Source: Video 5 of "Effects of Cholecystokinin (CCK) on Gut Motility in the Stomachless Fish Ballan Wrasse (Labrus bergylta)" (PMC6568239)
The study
The authors mount whole intestines from juvenile fish in aerated Ringer's solution at 14°C, film them, convert changing gut diameter into spatio-temporal maps, and test CCK with and without receptor blockers.

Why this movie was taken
It is one of four examples (Videos 2-5) of motility in empty intestines; no CCK treatment is mentioned for it. Bottom: the backlit intestine, tied with thread at both ends, oral end left and anal end right. Top: a scrolling grey-scale map made from the video; horizontal is position along the gut, vertical is time (printed 0 to 400, unit not visible in the frames supplied, probably seconds). Dark means smaller diameter, white larger, relative to the average. Labels under the map: S1, anterior bulbous; S2 and S3, first and second halves of the intestine between bulbous and hindgut; S4, hindgut. Playback is 30 times real speed; no scale bar is visible.

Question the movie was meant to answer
How does the diameter of each part of an empty, isolated intestine change over time, and do any changes move along it?

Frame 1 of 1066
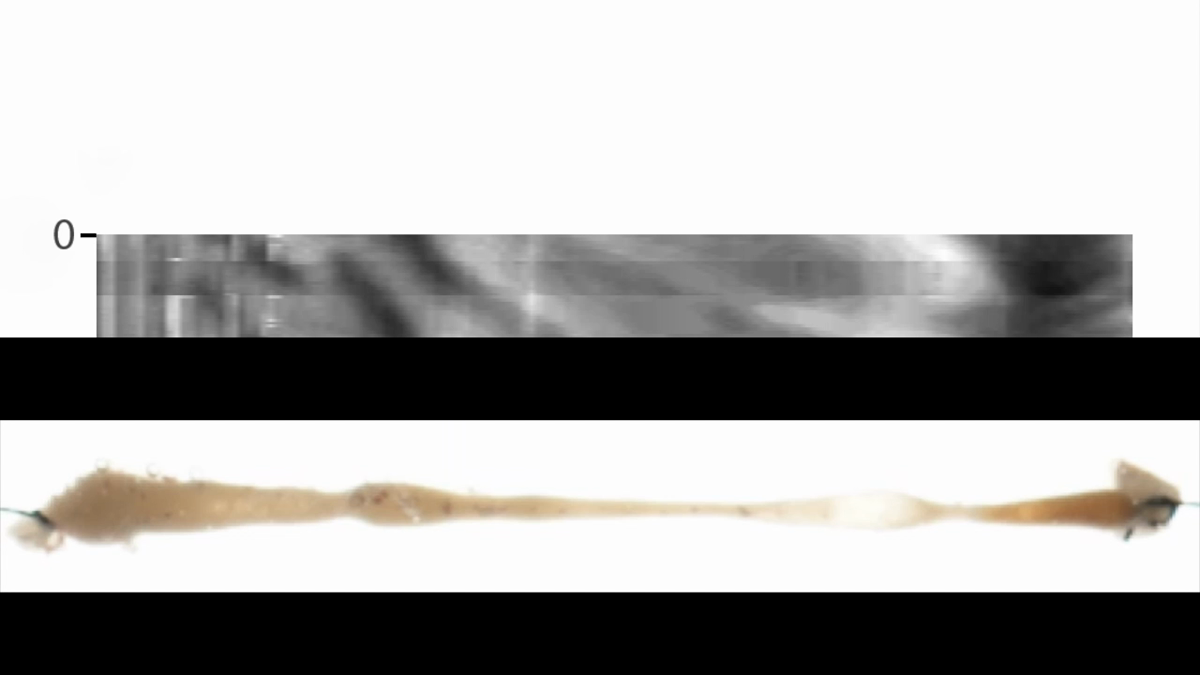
This is the isolated intestine of a stomachless fish, so the anterior bulbous takes over some of the storage role a stomach would have. Behind it runs a long, narrower midgut, then the hindgut. In vertebrate guts generally, circular muscle narrows the tube and longitudinal muscle shortens it; enteric neurons and pacemaker cells coordinate the two into standing contractions that mix and travelling ones that propel. Cut off from brain and circulation, and with no meal stretching the wall, this gut shows what its own circuits and muscle can generate, a baseline for judging CCK.

The muscle is already unevenly active or toned. The bulbous is broad, a short bulge lies behind a slight narrowing, and the midgut is slender. Just before the hindgut, one segment is swollen and pale, probably because trapped fluid stretches and thins its wall; a narrow neck separates it from the darker brown hindgut, which may hold residual bile-stained material.

One frame cannot show movement, but the visible strip of map can: dark bands in the anterior intestine slant analward with time, consistent with contractions travelling toward the hindgut. The early dark patch at the hindgut means it was narrower than its average, beside a widened distal midgut. Full-width horizontal steps are probably processing artefacts, not whole-gut contractions.

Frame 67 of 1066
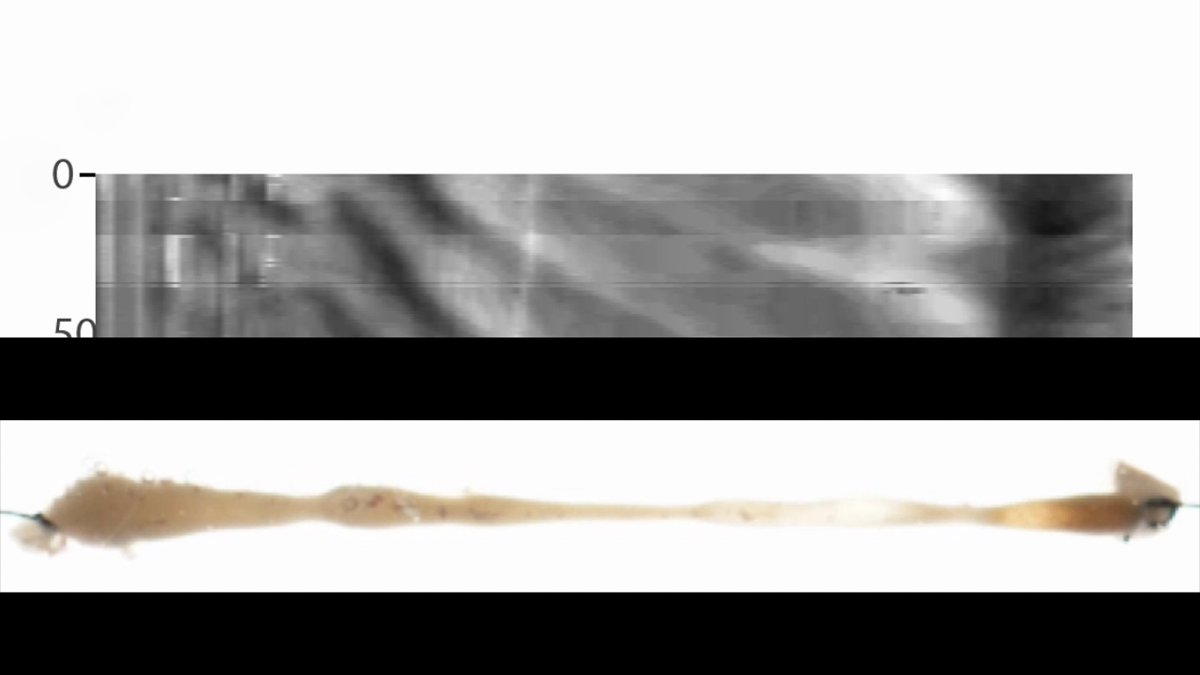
The anterior intestine is sending circular contractions analward. The waist already present before the proximal bulge travels through the bulge and becomes shallow in outline, while a new ring forms behind the bulbous, deepens and follows until it sits just oral to the bulge. Shallower rings nearer the bulbous appear only briefly and fade within the taper. The map is drawn ahead of the gut: it already reaches about 50 while the gut stands near 25, so this ring is the band that begins before 10, not the newest one. Neighbouring rings squeezing pockets would mix fluid, while migration could push it onward. Because this gut is isolated, its wall must generate the pattern, probably through pacemaker cells and enteric neurons.

The pale distal midgut first bulges analward against the neck, then slims as paleness spreads orally, supporting the trapped-fluid idea. Some fluid probably flowed back past a ring that did not close the lumen. As the pocket slims, the hindgut widens by about a tenth and its base brightens, so some probably also passed onward, although lower hindgut tone could contribute.

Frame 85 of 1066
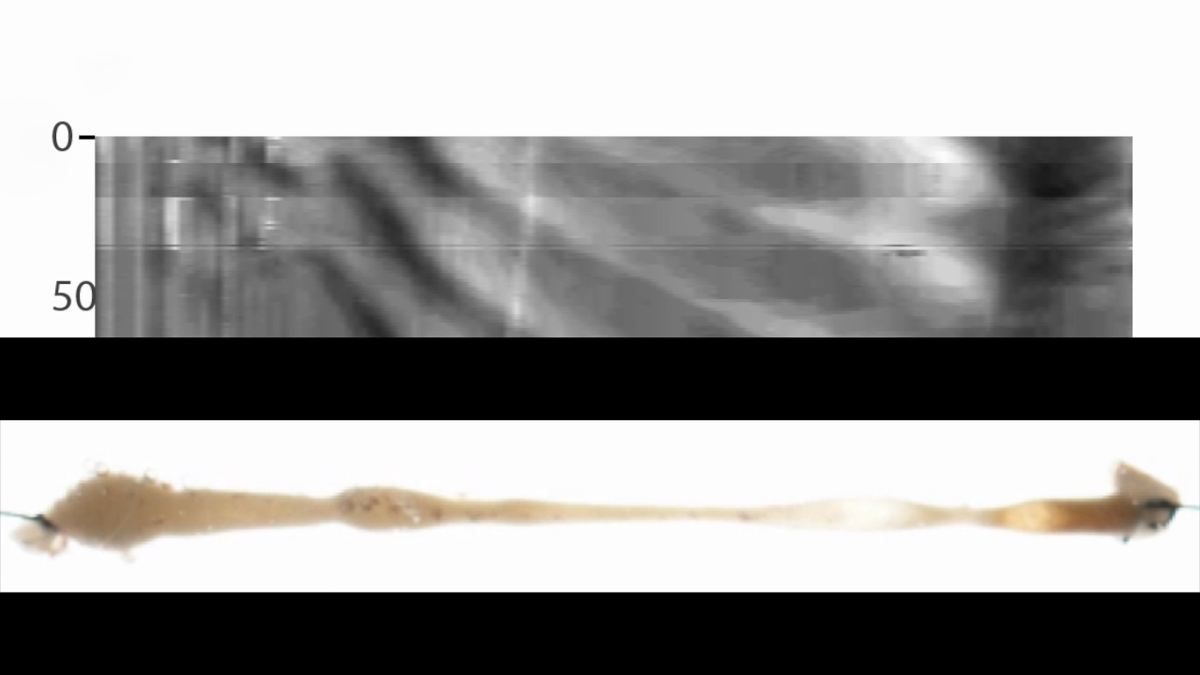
The intestine carries the same circular contraction further analward, with another ahead of it. The waist reaches the oral edge of the proximal bulge, while the preceding contraction narrows the gut just behind the bulge, leaving a shorter, rounder pocket between two constrictions. In the map, drawn ahead of the gut, successive dark bands pass the same point behind the bulbous about every 36 time units, and the next starts near 36. With the gut now at about 32, another contraction is due shortly. This spacing suggests a pacemaker rhythm, probably shaped by enteric neurons.

The distal midgut refills as its oral side narrows: the edge of the pale region retreats analward and the remaining segment swells, at the time of the second distal widening in the map. This supports mobile trapped fluid, now probably squeezed analward by an earlier contraction already well down the midgut. The map's widenings repeat at nearly the same interval as the anterior bands, and their shallower slant indicates faster travel through the midgut. The neck before the hindgut stays narrow, probably limiting outflow, although slight swelling and paling at the hindgut's base leave some leakage possible.

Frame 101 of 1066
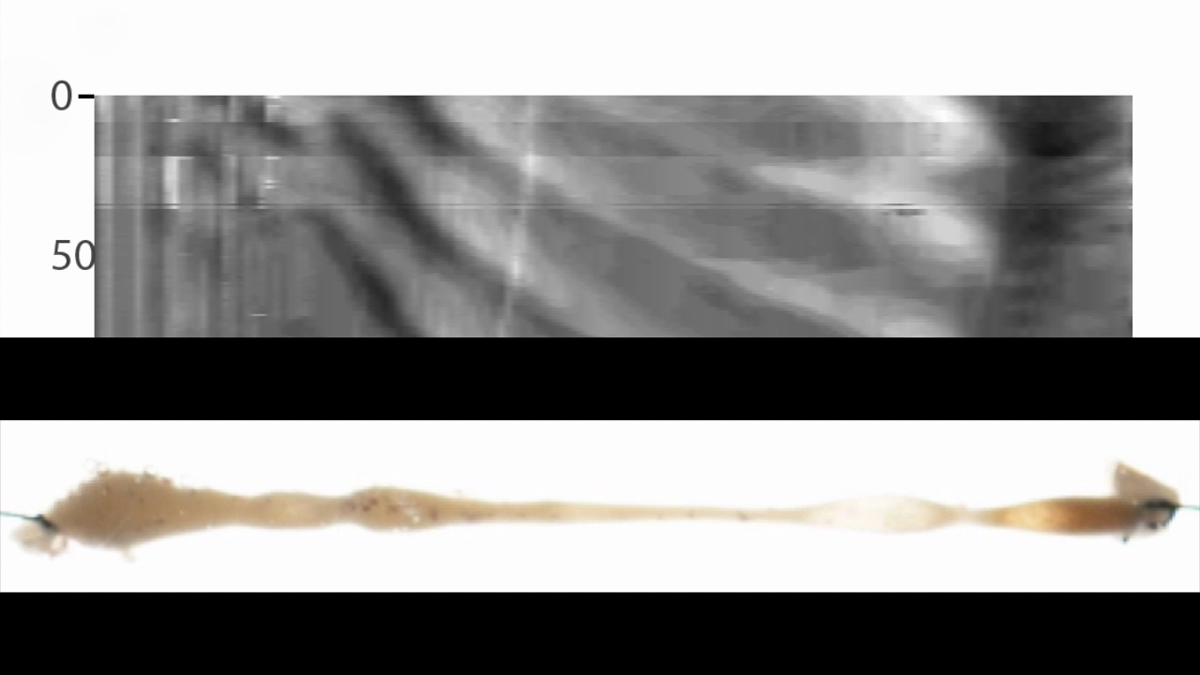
The intestine begins another round of circular contraction just behind the bulbous. The smooth anterior taper first ripples, then deepens into two shallow rings with a widened pocket between them, while the waist just before the proximal bulge sharpens. With the gut at about 38, the new ring is the map's band that starts near 36; the map, already drawn to about 75, shows it slanting analward, so this ring travels rather than stands and mixes. It passes any given point behind the bulbous about 36 units after its predecessor, which supports a repeating rhythm.

The distal midgut now holds its fluid in a shorter, rounder pocket. Its oral edge keeps retreating as the wall behind it narrows, probably an advancing contraction, and this matches the second distal widening in the map; the third, brightening just short of the hindgut, has still to reach the gut shown below. The neck remains tight, so the hindgut junction is probably acting as a functional barrier. The hindgut's base becomes more spindle-shaped, which could reflect slight filling or a change in its own tone.

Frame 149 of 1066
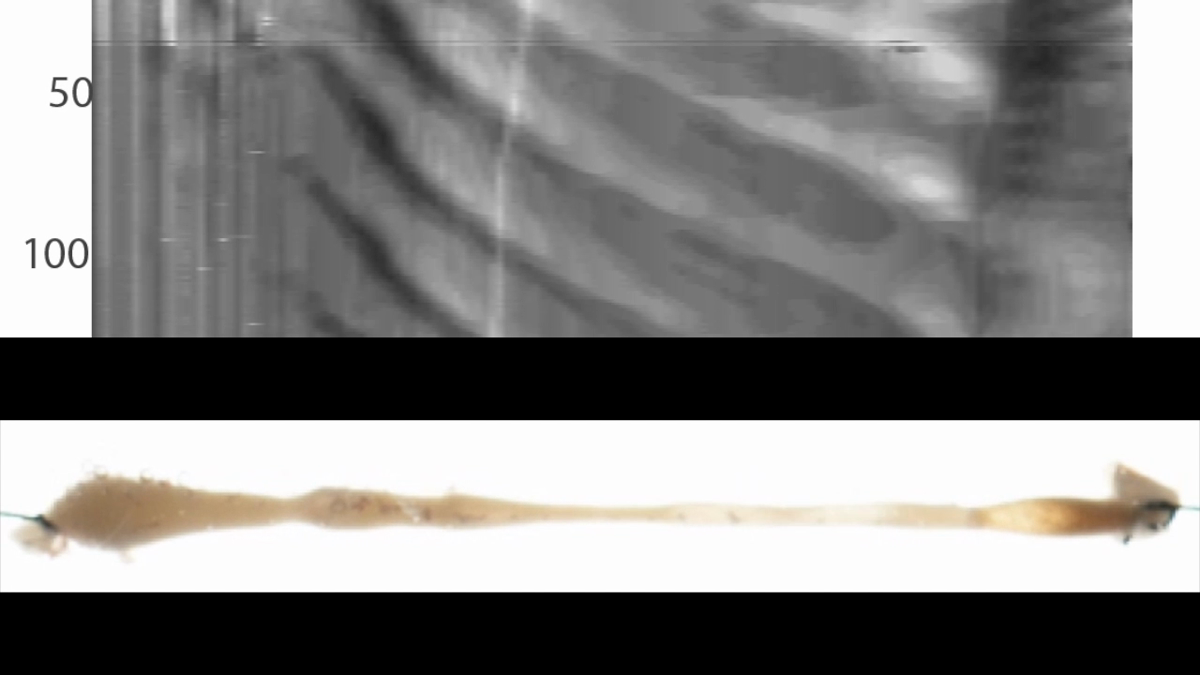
The intestine's anterior rings propagate. The foremost ring creeps analward and sharpens, while the ring ahead of it travels through the proximal bulge and becomes shallow in outline. The map traces both as slanting dark bands, and its bands pass a fixed point behind the bulbous about every 36 to 40 time units, a steady rhythm.

The distal midgut has emptied. Its pocket lengthens first, then flattens as paleness spreads orally, so some fluid probably flowed back past the contracting ring. The hindgut gains at the same time: it widens by roughly a tenth as the pocket collapses, its base pales and the sharp neck becomes less distinct. The loss on one side and gain on the other weaken the idea of a constantly closed barrier; the junction has probably relaxed and let some fluid pass, although lower hindgut muscle tone could also contribute. The map, already drawn to about 125 while the gut stands near 56, shows a larger step still to come: from about 80 to 85 the hindgut turns from dark to light. Distal widenings drawn after that are fainter, as expected if less fluid is left to stretch the wall.

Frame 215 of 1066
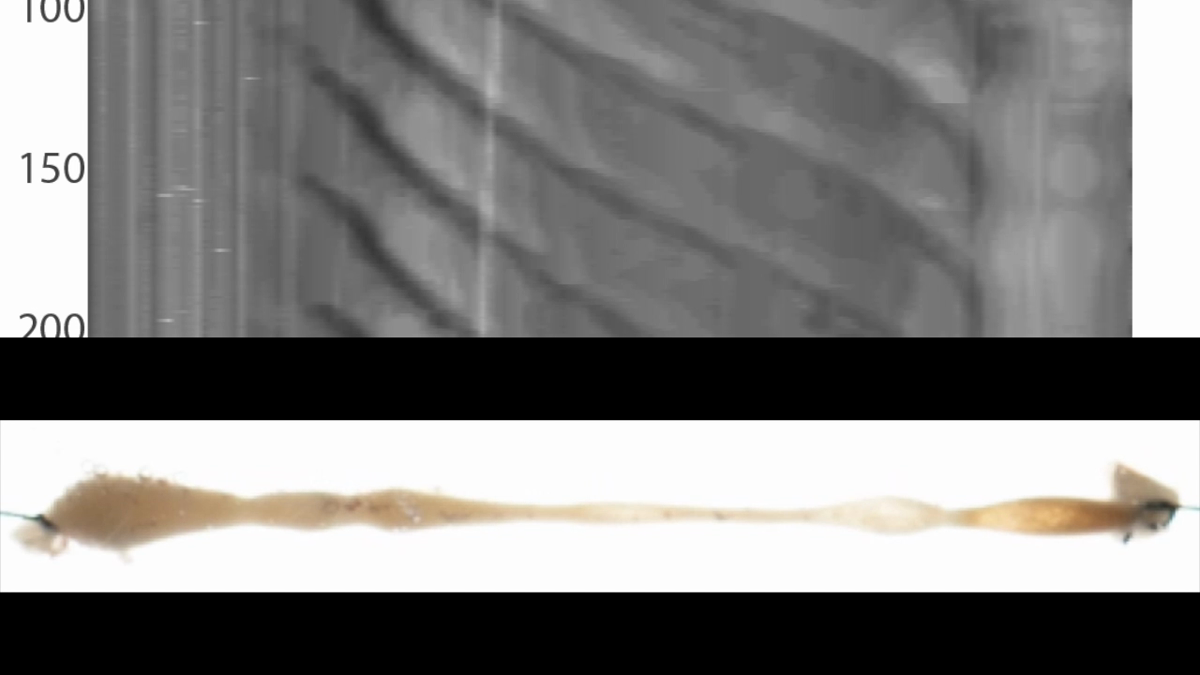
The midgut carries each contraction almost its whole length. Slanting dark bands in the map run from just behind the bulbous to the hindgut border, taking roughly 130 to 140 time units. New waves pass every 35 to 40 units, so three or four are on the gut at once. The even spacing fits a steady pacemaker behind the bulbous, which itself shows no clear wave. Waves go about twice as fast through the midgut, then slow and merge with the reformed neck, probably because coupling between muscle cells or enteric drive changes there.

The waves also move contents: the pale stretch shifts analward, shortens and swells into a spindle as the gut behind it narrows. The gut stands near 80 while the map is drawn to about 200, so this spindle is the last strong distal widening in the map, just before the hindgut turns from dark to light there. The hindgut keeps the width it gained earlier, which fits earlier fluid transfer, although altered muscle tone could contribute. The distal widenings drawn after this one are weaker.

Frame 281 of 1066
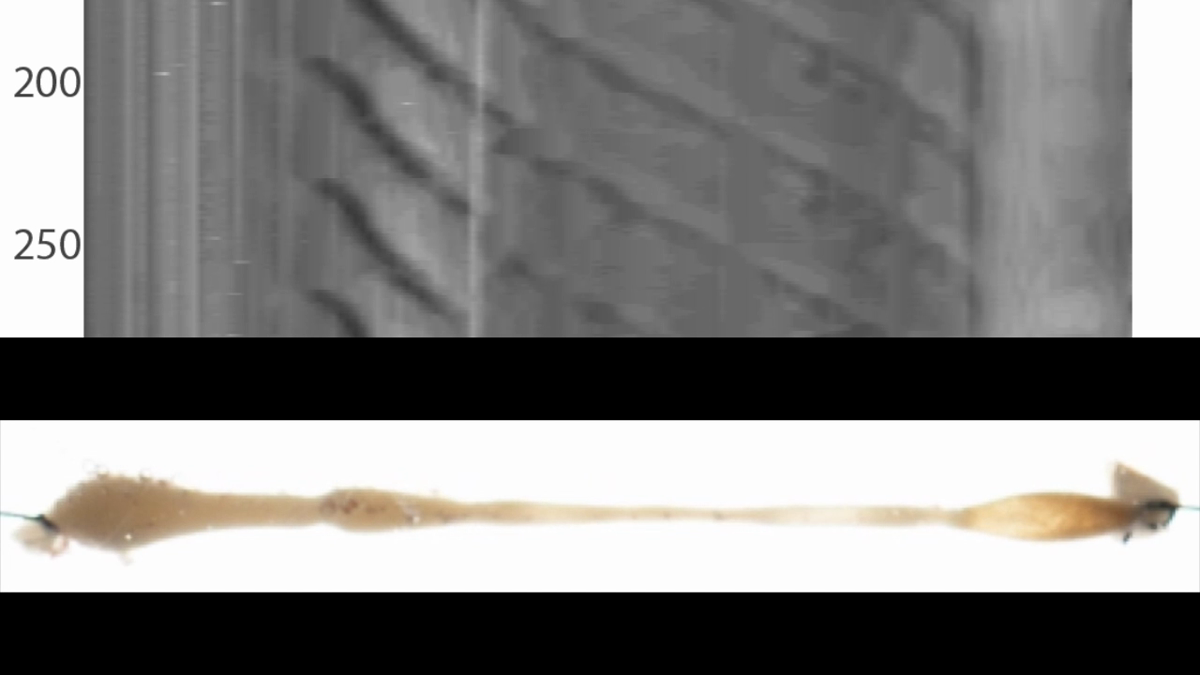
The midgut delivers fluid into the hindgut. The pale distal spindle collapses into a slender tube just as a travelling contraction reaches the hindgut border, while the hindgut broadens by about a fifth and its base brightens. If both parts are treated as round tubes, the midgut loses much of the volume that the hindgut gains. With the gut moving from about 80 to 105, this is the dark-to-light change at the hindgut in the map. It strengthens the case for transfer through a relaxed junction, though a fall in hindgut muscle tone could add to the widening. Some pale fluid remains along the midgut.

The map, already drawn to about 275, shows what follows. The pacemaker region behind the bulbous keeps firing about every 36 time units, but its later contractions pass less cleanly into the midgut. At the end of the proximal bulge, the wave that started near 155 steps slightly before continuing. The next one fades near 240 and reappears as weak patches about 15 units later. Rhythm and visible propagation are therefore separable: coupling between neighbouring muscle segments, or enteric drive, is probably weakening at this border. A slimmer midgut with less stretch could also contract too shallowly for the map to detect.

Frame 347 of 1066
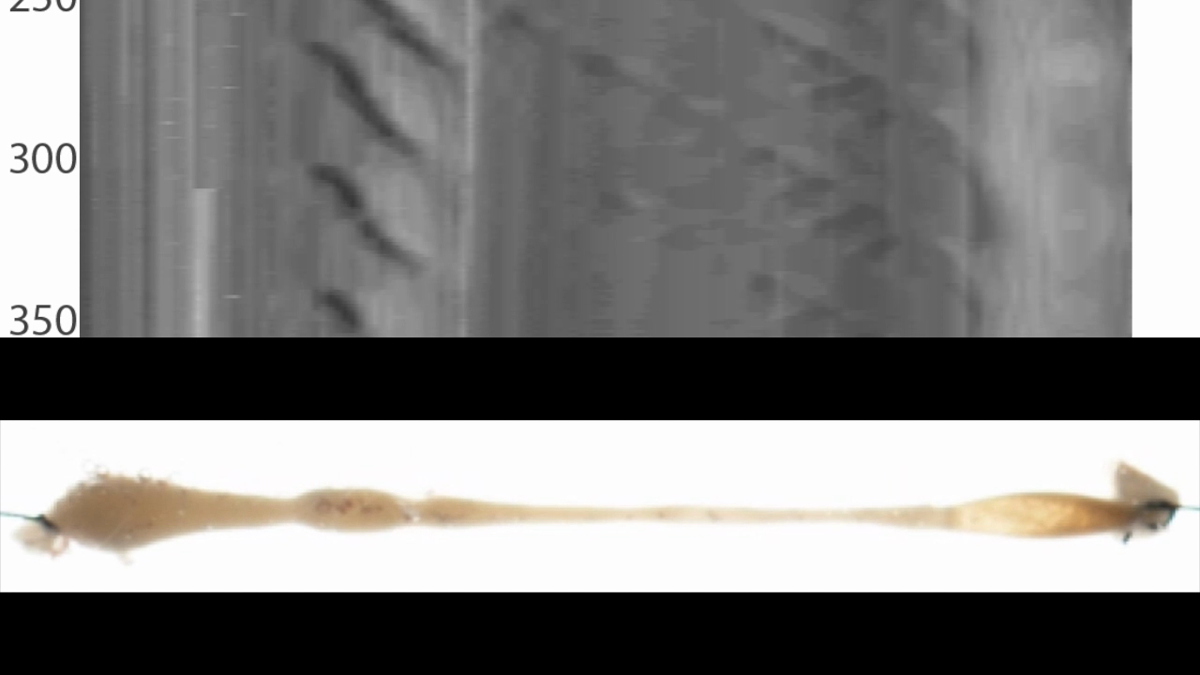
A further wave still moves fluid. The remaining pale stretch shifts analward, shortens into a spindle against the hindgut, then disappears as the hindgut's base broadens. The rest of the hindgut does not widen further, so any transfer is small, and some fluid may have slipped back orally. The gut is now near 130.

The map, drawn to about 350, is far ahead. In it the pacemaker region behind the bulbous keeps its rhythm while its waves narrow the gut visibly over a shorter distance. New dark bands start near 303 and 341, so the spacing is still about 37 time units. The bands from 264 and 303, however, fade within the proximal bulge instead of reaching its end, and the second is broken midway. The source therefore still initiates normally while visible contraction fails further orally, probably through poorer muscle coupling or enteric drive. Distally, short dark patches still line up along analward slopes and reach the hindgut border about 140 units after an anterior band began, the usual transit time, so weak activity probably crosses the midgut below what the map resolves. The bulbous's abrupt, fixed light strip is probably an edge-tracking jump, not relaxation.

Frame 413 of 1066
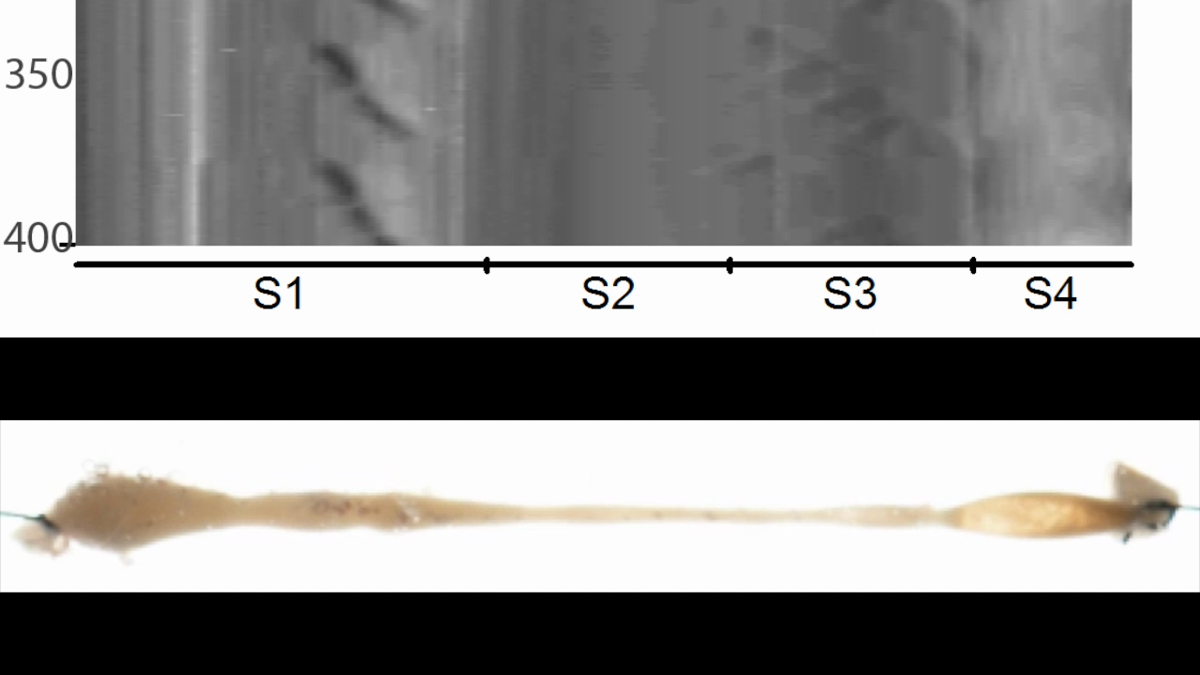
The anterior segment keeps sending contractions on schedule. The old waist moves into the proximal bulge and shallows it, and a fresh waist then appears closer to the bulbous. With the gut near 154, this is the band that began near 152, long since scrolled past in the map. Ahead of these, an earlier contraction is crossing S2 as a shallow narrowing of about a quarter of the local width, so S2 still conducts at this stage. The labels now place the whole anterior region, bulge included, in S1, so the pacemaker lies within the authors' anterior bulbous segment, not behind it as I wrote.

The last part of the map shows a later state. New S1 bands start near 341 and 378, still about 37 time units apart, and the completed one fades near 368, at about the same place as its predecessor. S2 is nearly silent, yet S3 contracts weakly. One chain of dark patches descends analward from about 340 to 370, and another begins near 376. That interval matches S1, and the first chain reaches the hindgut border about 140 units after an S1 band began near 230, the earlier transit time. This favours signals crossing S2 without enough contraction to register, although entrained local circuits remain possible.

The hindgut stays broad and pale while its neck sharpens. Only a small pale swelling lies just oral to it, suggesting little fluid remains to move.

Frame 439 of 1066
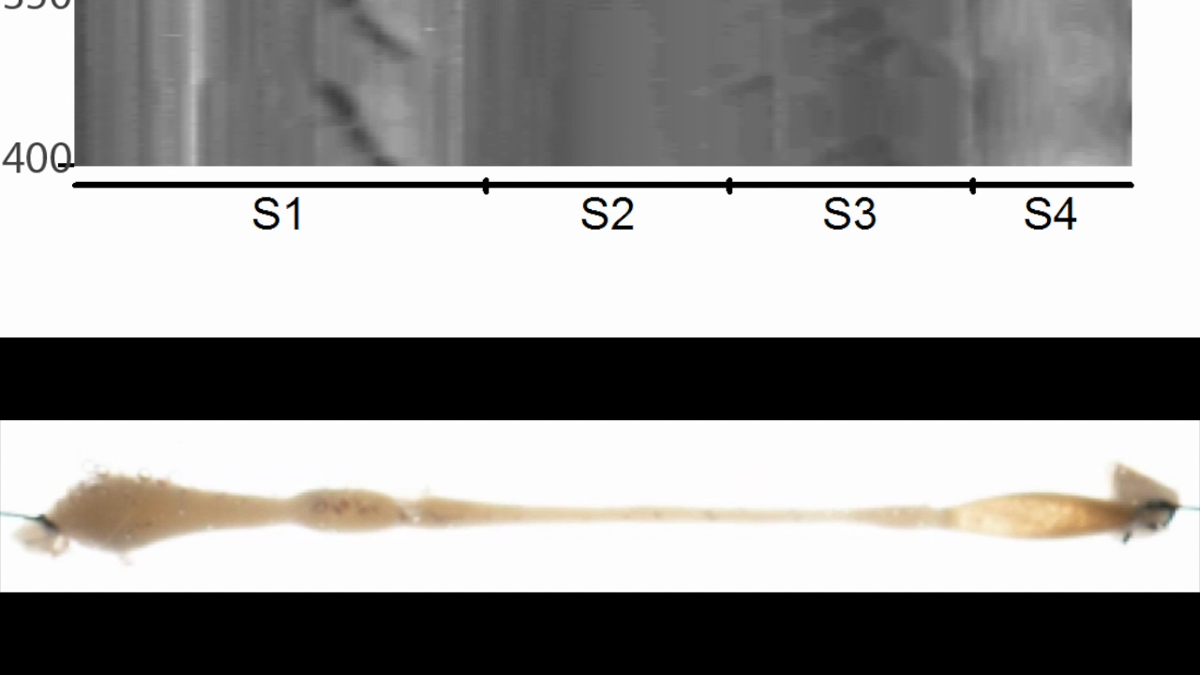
The anterior segment sends another circular contraction analward, with its predecessor still travelling ahead. The fresh waist near the bulbous creeps steadily toward the hindgut and sharpens. A second constriction tightens at the far end of the proximal bulge as the older wave leaves it, and the wall between them rounds into a short pocket. The two pass the same point about 35 time units apart. Because both rings advance, the pocket's contents are probably carried analward as well as mixed.

With the gut near 164, these rings are the map's bands from about 118 and 152, which both continued across S2 toward the hindgut; the short-lived bands now left at the map's end belong to a later stage. The rings here are therefore those of a gut that still propagates.

The midgut stays slender. Its small pale swelling beside the hindgut becomes only briefly distinct before blending into the taper, and the hindgut barely changes. Weak distal activity continues, but no clear fluid transfer occurs.

